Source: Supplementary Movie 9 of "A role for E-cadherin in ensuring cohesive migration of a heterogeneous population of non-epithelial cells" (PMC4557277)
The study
The authors film the migrating posterior midgut (PMG) in living Drosophila embryos. It contains epithelial cells (principal midgut epithelial cells, PMECs) and mesenchymal cells, including interstitial cell precursors (ICPs). They test what the adhesion molecule E-cadherin, and the endocytosis and recycling of membrane proteins, do in this migration.

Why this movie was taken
It is one of the movies used to track nuclei. The embryo expresses a dominant-negative Rab11 (Rab11DN), which impairs recycling of endocytosed proteins, in all midgut cells. StingerGFP (shown in grey) labels PMG cell nuclei; the tracking separates the cell types by nuclear diameter (PMECs under 3.5 µm, ICPs over 5.5 µm). Single panel, two-photon microscopy, projection of 2 z-slices of 1.5 µm. It starts at the initiation of germband retraction, with a frame every 2 min; the file has 11 frames. No clock, scale bar or labels are visible in the frames supplied; the embryo's orientation (dorsal or lateral) is not stated for this movie.

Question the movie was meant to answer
How do the nuclei of the two midgut cell types move (speed, direction, coordination between neighbours) when Rab11 function is impaired?

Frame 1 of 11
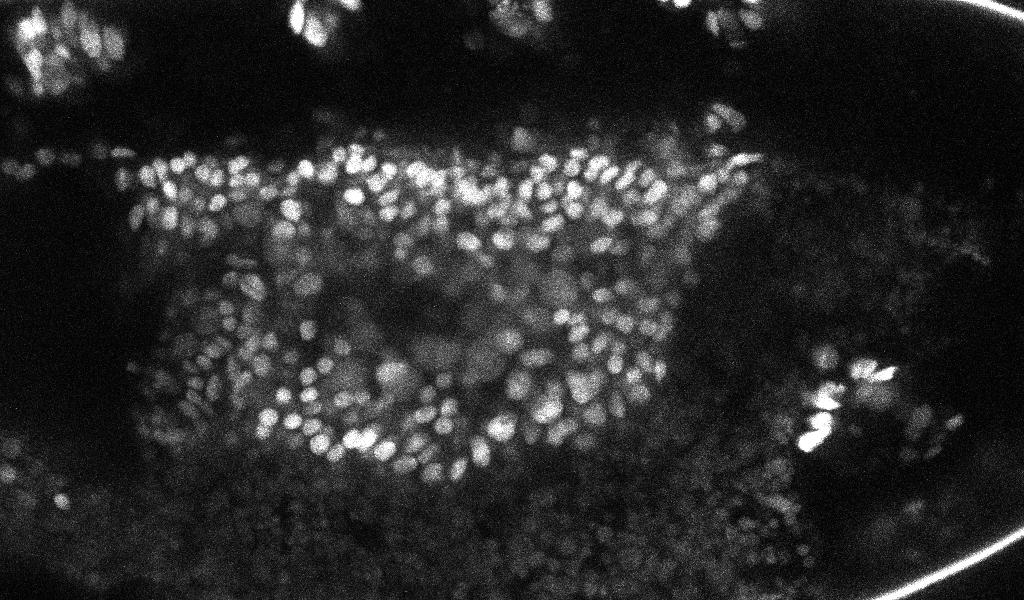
The posterior midgut is the hind half of the future gut. In normal embryos its epithelium loosens in a partial epithelial-mesenchymal transition, and its cells then crawl as a group along the visceral mesoderm to meet the anterior midgut. PMECs form the bulk of the group and stay attached to one another through E-cadherin. ICPs are mesenchymal and more loosely attached. Moving cells must keep remodelling their contacts, taking up adhesion molecules and other membrane proteins and returning them to the surface. Rab11 drives much of that return, so Rab11DN tests whether recycling is needed for cells to advance and for neighbours to move together.

As germband retraction begins, the midgut cells are still a cohesive mass despite impaired recycling. Small, bright StingerGFP nuclei, probably PMECs, crowd several deep along one flank and curve round the rest, enclosing a dim centre that may be the lumen or cells out of focus. Larger, fainter nuclei lie mainly inside this rim, as expected for ICPs, although without a scale bar size is only a guide. The bright nuclei in separate clusters beyond the mass probably belong to other tissues where the driver is active. One frame cannot show speed, direction or coordination, nor whether this arrangement is already abnormal.

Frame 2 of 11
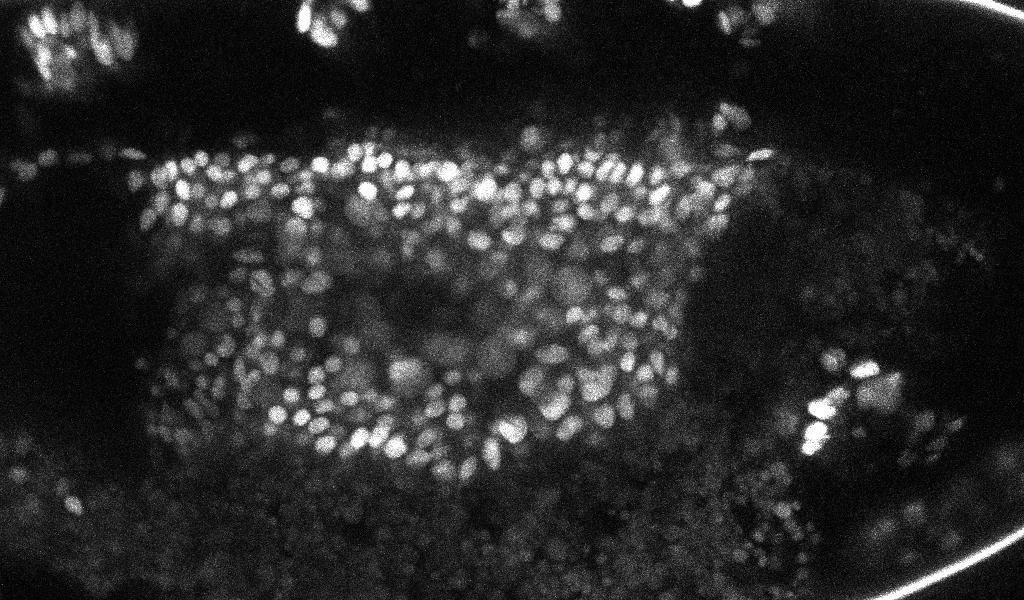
The midgut mass travels mostly together over these two minutes, but one flank already leads. PMEC-sized nuclei in the middle of the denser flank shift toward the nearby embryo end by almost one nuclear diameter, those on the opposite flank by about half to two thirds, and the nuclei between them, including the larger, ICP-like ones, by amounts in between. Most keep their neighbours. Cells expressing Rab11DN therefore still hold together over this interval, and speed varies with place in the gut, with no clear difference between the two nuclear classes.

Much of this movement is probably passive. Nuclear clusters outside the gut shift by about half to three quarters of a diameter in the same direction, as expected if germband retraction is carrying the tissues along, whereas crawling should displace midgut cells relative to their surroundings. The eggshell stays still and the bright cells near the embryo end do not advance, which argues against simple stage drift, though the embryo could be shifting within its shell. Active migration would have to be judged after subtracting this shared motion. The slightly clearer large nuclei probably reflect a change in focal depth.

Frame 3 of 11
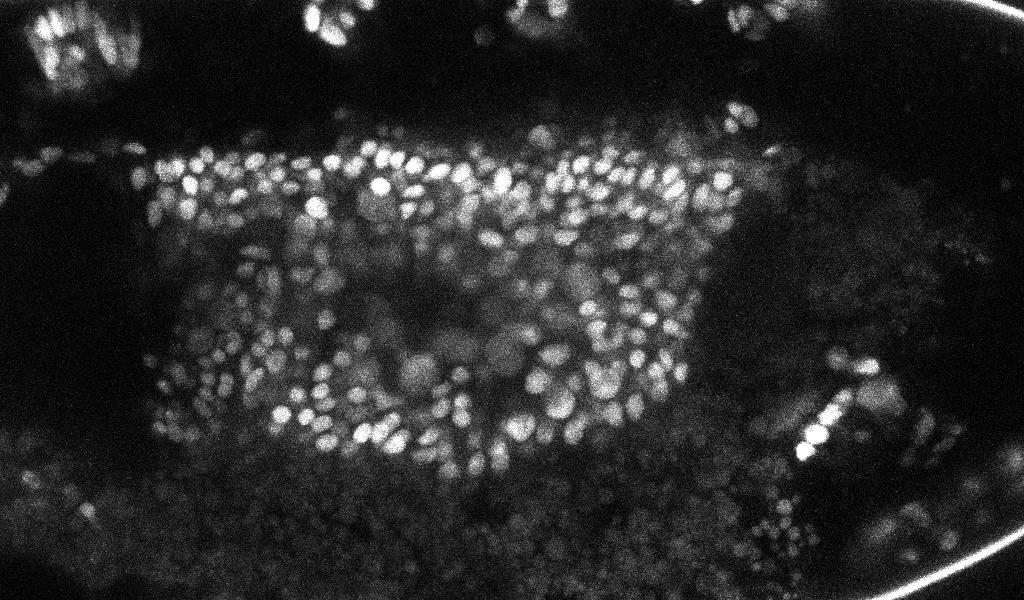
The difference between the midgut's two flanks widens: they shear past each other while each keeps its local order. PMEC-sized nuclei along the denser flank mostly advance about 0.7 to 0.9 nuclear diameter toward the nearby embryo end, those at its trailing end less, whereas many on the opposite flank move half that or hardly at all. Clusters outside the gut beside the faster flank shift in the same direction by roughly half a diameter to slightly more, so shared tissue movement does not explain everything.

The extra displacement could be active crawling, but uneven pull from the retracting germband or a slight rotation of the gut would also produce it. The large, ICP-like nuclei differ among themselves: one near the dim centre moves about as far as the fast flank, while several beside the slow flank lag. Position therefore seems to predict speed better than cell class here. Most recognisable neighbours stay together, so impaired recycling has not visibly broken up local groups.

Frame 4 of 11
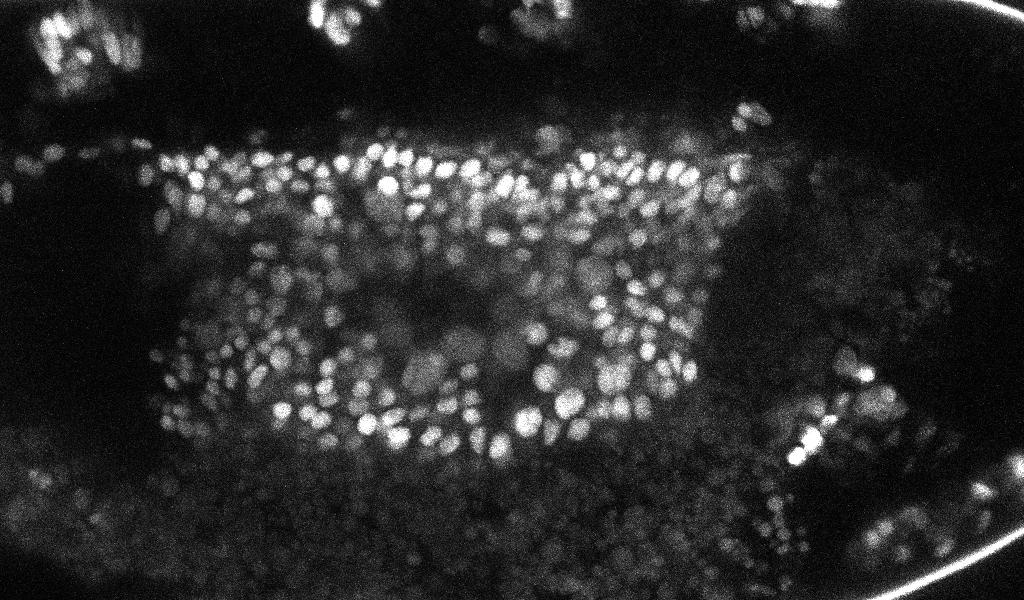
The shear between the midgut's flanks eases, mainly because the faster side slows. Small, PMEC-sized nuclei along the denser flank advance only about half a nuclear diameter. The leading part of the opposite flank and the faint cells at its far trailing end nearly keep pace, while bright nuclei along the trailing half of its outer rim advance less than a third of a diameter, some hardly at all. Several large, ICP-like nuclei travel about as far as the small nuclei beside them, so impaired recycling produces no obvious difference between classes here.

Cells along the slower flank's outer rim also shift toward the dim centre by about a quarter of a diameter, as much as or more than many of them advance, so the mass may be narrowing on this side. Its cells could be rearranging, or surrounding tissue could be pressing on it; nuclei leaving the thin optical slice could exaggerate this.

Most clusters outside the gut shift a similar distance to the denser flank or slightly less, so passive transport by the retracting germband may dominate again. The bright column near the embryo end instead moves slightly sideways and back, which argues against whole-embryo drift.

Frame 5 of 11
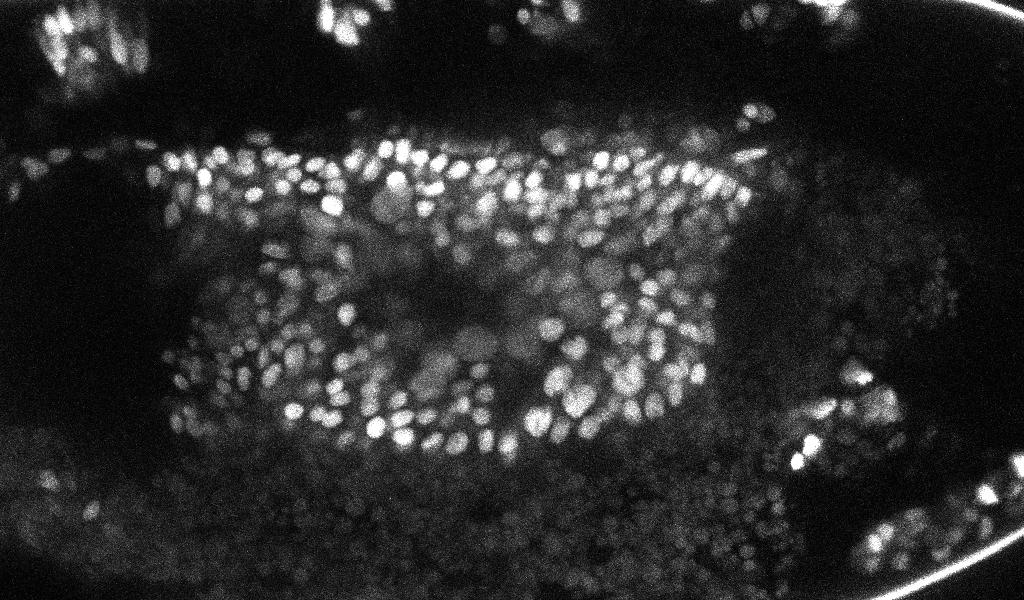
The midgut cells advance together again, and the trailing cells on the previously slower flank now catch up, moving at least as far as the leading cells. Impaired recycling has therefore not left them detached. The shear has shifted to within the denser flank: its outermost row of PMEC-sized nuclei advances almost one nuclear diameter, while many nuclei just inside it move only about two thirds of that. Neighbours stay in order along each row, so the layers seem to slip slightly past each other without breaking up. Traction on the adjoining visceral mesoderm could cause this, but so could drag from that tissue, which is unlabelled here.

The large, ICP-like nuclei mostly move about as far as nearby small ones, again showing no clear class difference. Clusters outside the gut travel a similar distance to the inner rows, so germband retraction probably still supplies most of the motion. The slight narrowing noted earlier does not continue, which weakens the case for sustained rearrangement.

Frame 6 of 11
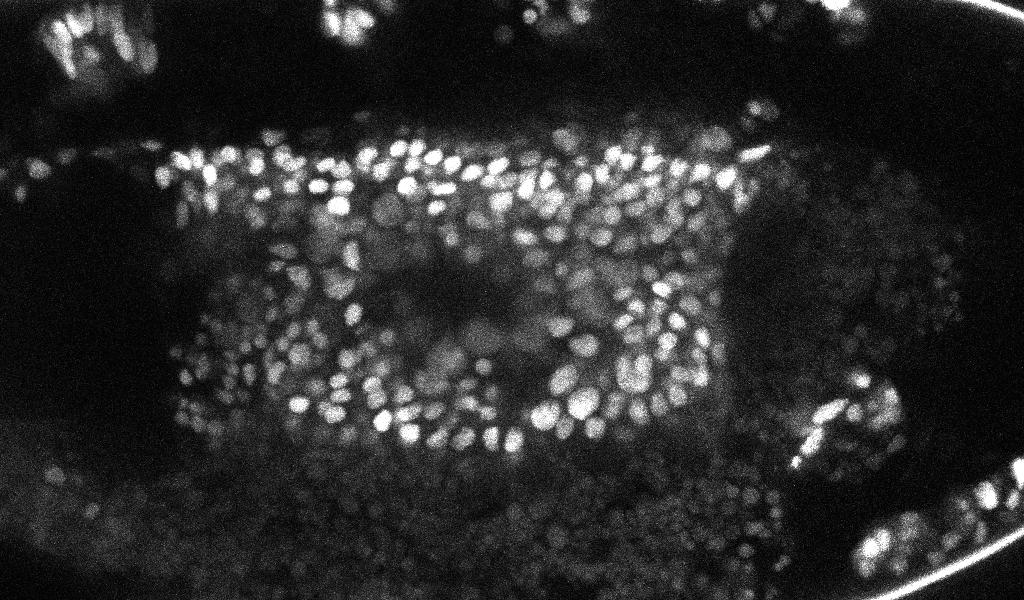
The shear between the midgut's two flanks returns, so their movement stays unevenly matched while each flank keeps its local order. PMEC-sized nuclei in the middle of the denser flank advance about two thirds to three quarters of a nuclear diameter, whereas those at its trailing end move about half and those along the opposite flank mostly about a third. The opposite rim's rear and middle cells also edge toward the dim centre, by nearly as much as they advance, so narrowing on this side recurs in steps. The large, ICP-like nuclei beside the slower flank lag with their small neighbours, and those nearer the dim centre move slightly farther. This again favours position over cell class, and impaired recycling has not released ICPs from the group's motion.

Several bright clusters outside the gut move less than the fast flank, so uniform transport by germband retraction cannot account for its full advance. However, some faint nuclei lying directly against that flank travel nearly as far as it does. Moving neighbouring tissue, possibly mesoderm, may therefore be carrying or dragging these cells, although active crawling could also contribute. The slip between the flank's outer and inner rows is now smaller.

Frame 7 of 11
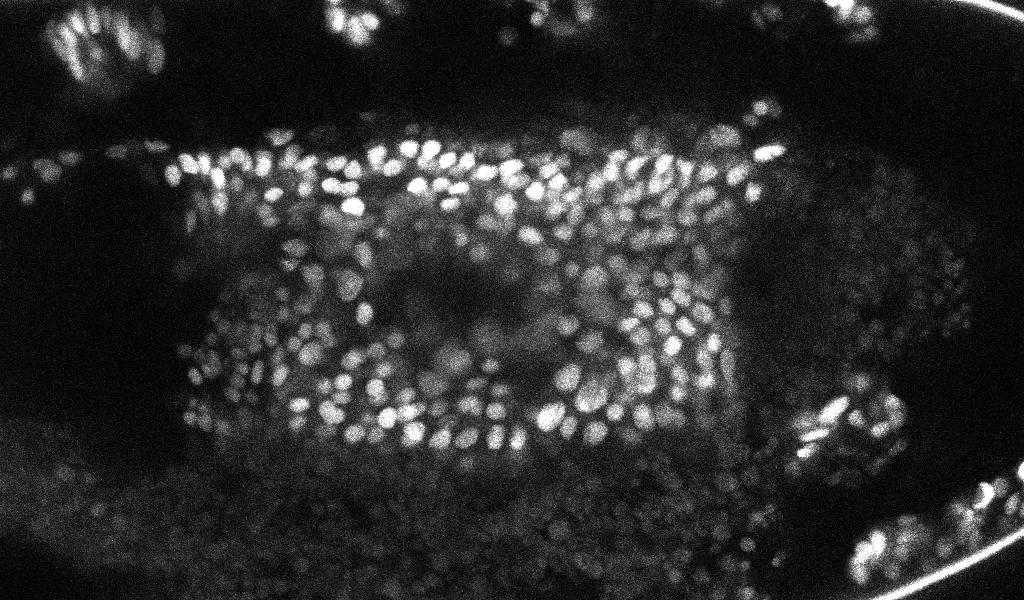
The midgut's shear sharpens: PMEC-sized nuclei along the middle of the denser flank advance about three quarters of a nuclear diameter, while its trailing end still moves only about half. Many cells along the opposite outer rim move a quarter or less. The recurring mismatch suggests that the two sides experience different forces, from uneven tissue drag, slight gut rotation or active crawling.

The large, ICP-like nuclei follow this gradient. One toward the dense flank moves roughly twice as far as several near the slow rim, which creep along like their small neighbours. Despite impaired recycling, cells still keep their local order, and position still predicts speed better than nuclear size.

Faint nuclei against the fast flank mostly travel somewhat less than it does, and distant clusters move about a third of a diameter, as far as or farther than the slow rim. Local tissue transport therefore remains plausible, and the slow rim may be held back relative to the tissue around it. Near the slow flank's leading end, one large, notched profile now appears as two bodies. These are probably overlapping nuclei separating in the thin slice, not clear evidence of division.

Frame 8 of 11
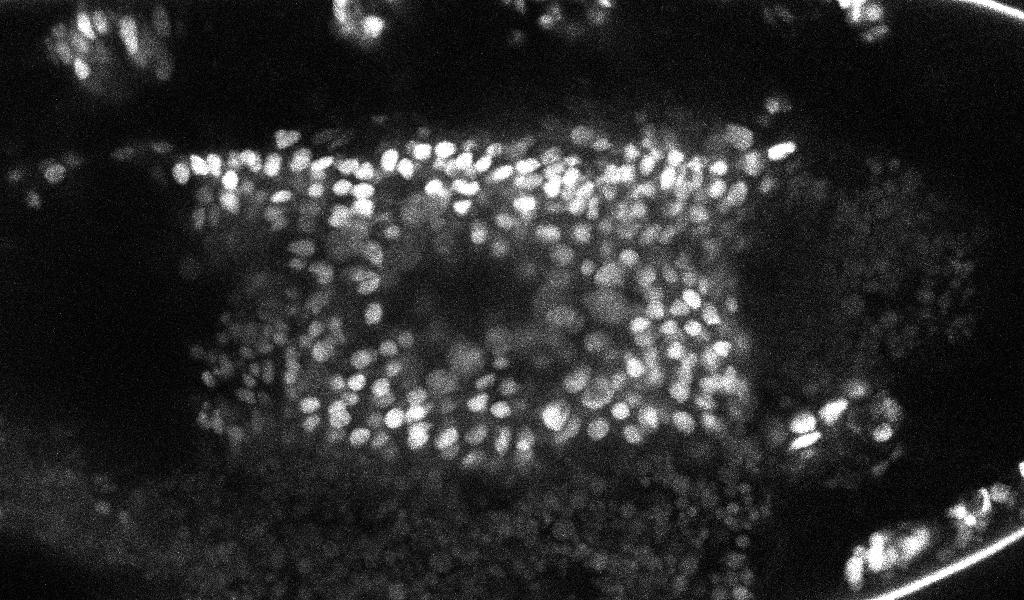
The midgut's shear continues as a graded difference, as expected if contacts still spread force between cells despite impaired recycling. PMEC-sized nuclei in the middle of the denser flank advance about 0.8 to 1 nuclear diameter, those at its tip about 0.6, and most along the slow flank's leading half only a quarter to half. Neighbours mostly keep their order, so the mass deforms without splitting along a line. The slow flank's far trailing cells advance about three quarters of a diameter, well ahead of those in front, so this side probably shortens.

At the slow flank's leading corner, the visible front extends by about two nuclear diameters although the nuclei already there move far less. Faint nuclei brighten ahead of them, so cells are probably rising or tilting into the optical slice and filling the corner, not racing forward within it.

The large, ICP-like nuclei fit the gradient: one toward the dense flank travels about twice as far as several near the slow rim. Faint nuclei against the fast flank vary, moving on average roughly 70% as far as its cells. Carriage by adjoining tissue could supply much of the motion, with crawling or gut rotation adding to it.

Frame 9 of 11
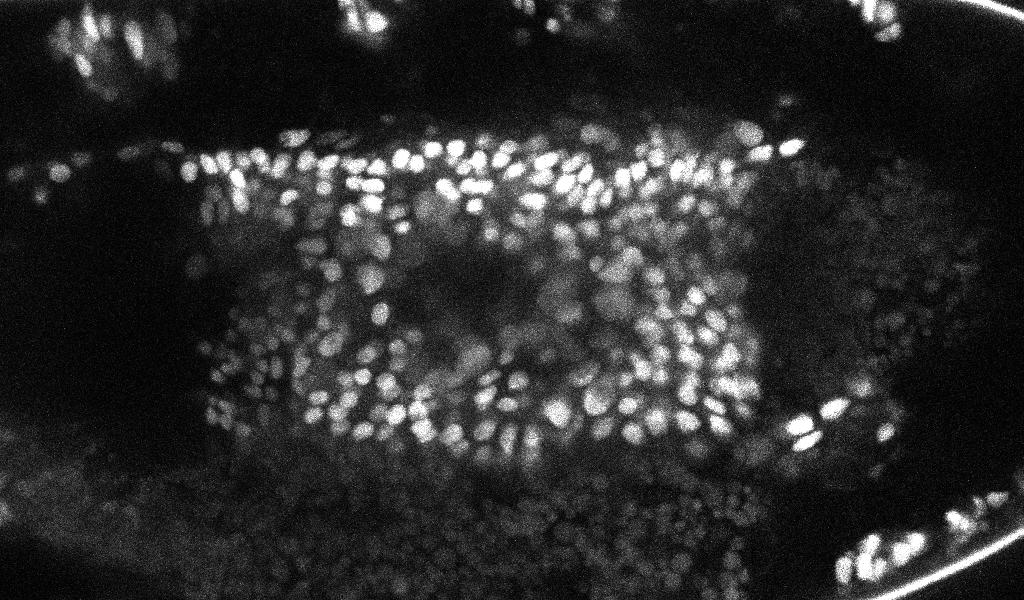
The midgut's sheared advance continues more gently, so impaired recycling still has not halted movement or broken up local groups. PMEC-sized nuclei in the middle of the denser flank move about 0.6 to 0.9 nuclear diameter, those at its trailing end about half. Most along the opposite rim move only 0.1 to 0.4. There, trailing cells edge inward while several at the leading corner move slightly outward. Combined with the shear, this pattern supports some rotation or tilting of the gut, although it is not uniform enough to be rigid. More nuclei brighten at that leading corner, so the front there keeps filling with cells entering the slice, which also fits tilting.

The large, ICP-like nuclei again vary with location: several centrally placed ones advance about half a small-nucleus diameter, while one beside the slow rim scarcely moves. Faint nuclei against the dense flank mostly travel about 0.4 to 0.7 diameter, not far behind its cells, so tissue carriage remains plausible. The cluster near the embryo end instead moves backward, arguing against whole-embryo drift.

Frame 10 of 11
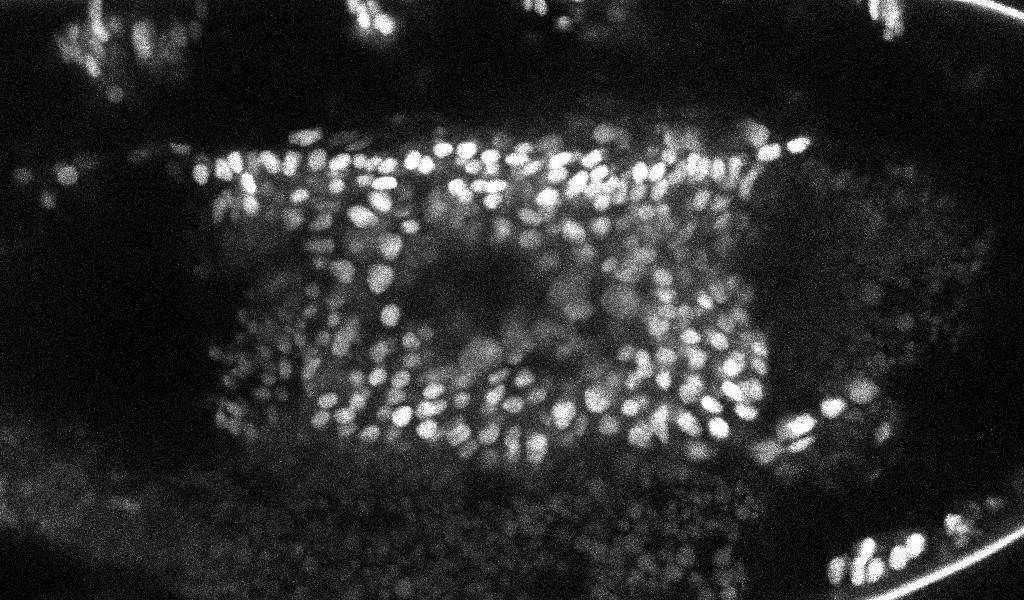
The midgut keeps advancing with shear, and cells along its dense flank now catch up with those in front. PMEC-sized nuclei in the leading half of that flank mostly advance about 0.8 to 1.1 nuclear diameters, but those at its very tip move only about half. There the spacing closes, and several nuclei now stand side by side, elongated across the direction of travel. This suggests local compression, perhaps where the front meets resistance, although a changing optical slice could exaggerate it.

Cells at the slow flank's leading corner barely move or edge backward, while leading-edge cells just above them shift toward that flank. This adds support for rotation or tilting, but trailing cells show no matching return flow, so the gut is also deforming.

The large, ICP-like nuclei still follow position: central ones advance about 0.4 to 0.7 small-nucleus diameter, those near the slow rim 0.4 or less. With Rab11DN, cells remain mobile and largely keep their neighbours, but their speeds stay uneven.

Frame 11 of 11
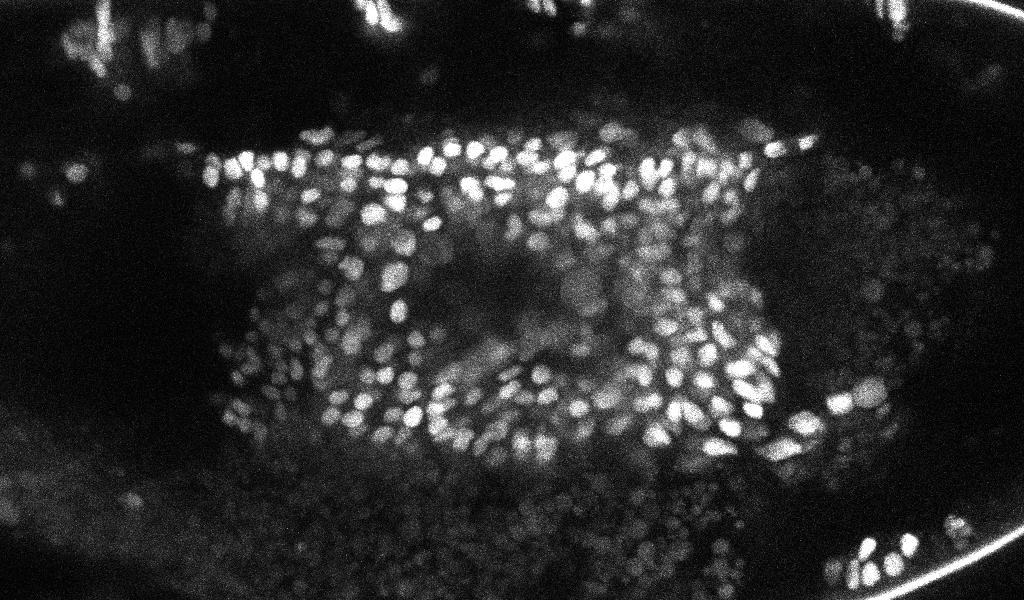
The midgut's shear largely relaxes, and the slow flank catches up. PMEC-sized nuclei at its leading corner, which barely moved before, mostly advance about 0.5 to 0.8 nuclear diameter, while many along the dense flank move about 0.3 to 0.8. Previously stalled cells therefore remain mobile and coupled to the group despite Rab11DN. The switch weakens the case for steady rotation and suggests intermittent traction or uneven tissue drag. Many clusters outside the gut move forward about half a diameter, so much of this motion is again probably shared.

At the dense flank's tip, nuclei become less elongated and more staggered, so the compression inferred last time was brief or partly produced by the optical slice. The clearest large, ICP-like nuclei advance about 0.7 to 1 small-nucleus diameter, similar to or slightly farther than nearby small ones.

Across the movie, cells expressing Rab11DN advance as a cohesive but unevenly moving group. Whether recycling loss slows or disorders them requires control embryos and subtraction of the shared motion.

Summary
In normal embryos, midgut cells loosen their epithelial organisation and crawl collectively along visceral mesoderm, remodelling contacts by taking up and returning membrane proteins. Rab11DN impairs that return. Here the cells still advanced toward the nearby embryo end throughout 0–20 min without breaking apart, but unevenly. The dense flank already led at 0–2 min and sheared past the other flank at 2–4 min; the difference eased at 4–6 min and vanished at 6–8 min, returned at 8–18 min, and finally the slow flank caught up (18–20 min). Followed nuclei in the dense flank's middle travelled roughly seven to eight small-nucleus diameters in total, against about three and a half to five along the opposite rim. Most neighbours kept their order. The front changed shape: it began slanted, with the dense flank's tip ahead, and ended nearly square, as nuclei came into view and filled the slow flank's leading corner (mainly frames 7–11). PMEC-sized and large, ICP-like nuclei followed the same local pattern, in keeping with reports that ICPs are carried along by the PMECs they adhere to (PMC9281564). Tissue clusters outside the gut moved forward about four to six diameters, at least as far as much of the slow rim but less than the dense flank's middle. Germband retraction probably supplied much of the motion, with crawling possibly adding to it on the dense side.

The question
Partly answered. Direction is clear: both nuclear classes advance toward the nearby embryo end overall in every interval, although some slow-rim nuclei briefly stall or edge backward. Small nuclei cover roughly 0–1.1 of their diameter per 2 min, depending on position. Coordination is strong locally but uneven across the gut: among nuclei that could be followed throughout, about 85% of neighbouring pairs stayed adjacent. Large nuclei generally match their small neighbours, so I see no consistent class difference, although class was judged by appearance without a scale bar. In the paper's wild-type tracking movie (Supplementary Movie 5), neighbour pairs were kept about as well (82%), but both flanks advanced by more similar amounts and cells toward the front mostly travelled farther than those at the rear. Here the flanks differ nearly twofold and the front cells are not the fastest. That fits poorer coordination without Rab11 function, but one embryo of each, seen in different orientations and slices, cannot establish it. More embryos and subtraction of shared tissue motion are needed, particularly to isolate active migration.

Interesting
First, roughly regularly spaced clusters beside the dense flank generally move forward, whereas clusters along the eggshell near the embryo end drift backward (frames 5–11). This may be the germband flowing around the pole. I am moderately confident; a segmental marker and tissue-flow tracking would test it.

Second, the gap narrows between the slow flank's leading corner and the bright column near the embryo end, and by frame 11 elongated nuclei almost bridge it. Nuclei brightening into the slice close much of this gap, so the tissues could be making contact or be already connected. My confidence is low because the optical slice changes; membrane and hindgut markers with full stacks would help.

Third, a sparse file of cells trailing behind the dense flank advances roughly half as far as nuclei in that flank's middle. These may be stragglers or another tissue on the same track. The difference in motion is fairly clear, their identity is not; mesoderm and midgut markers, with longer tracking in controls and Rab11DN embryos, would distinguish these.

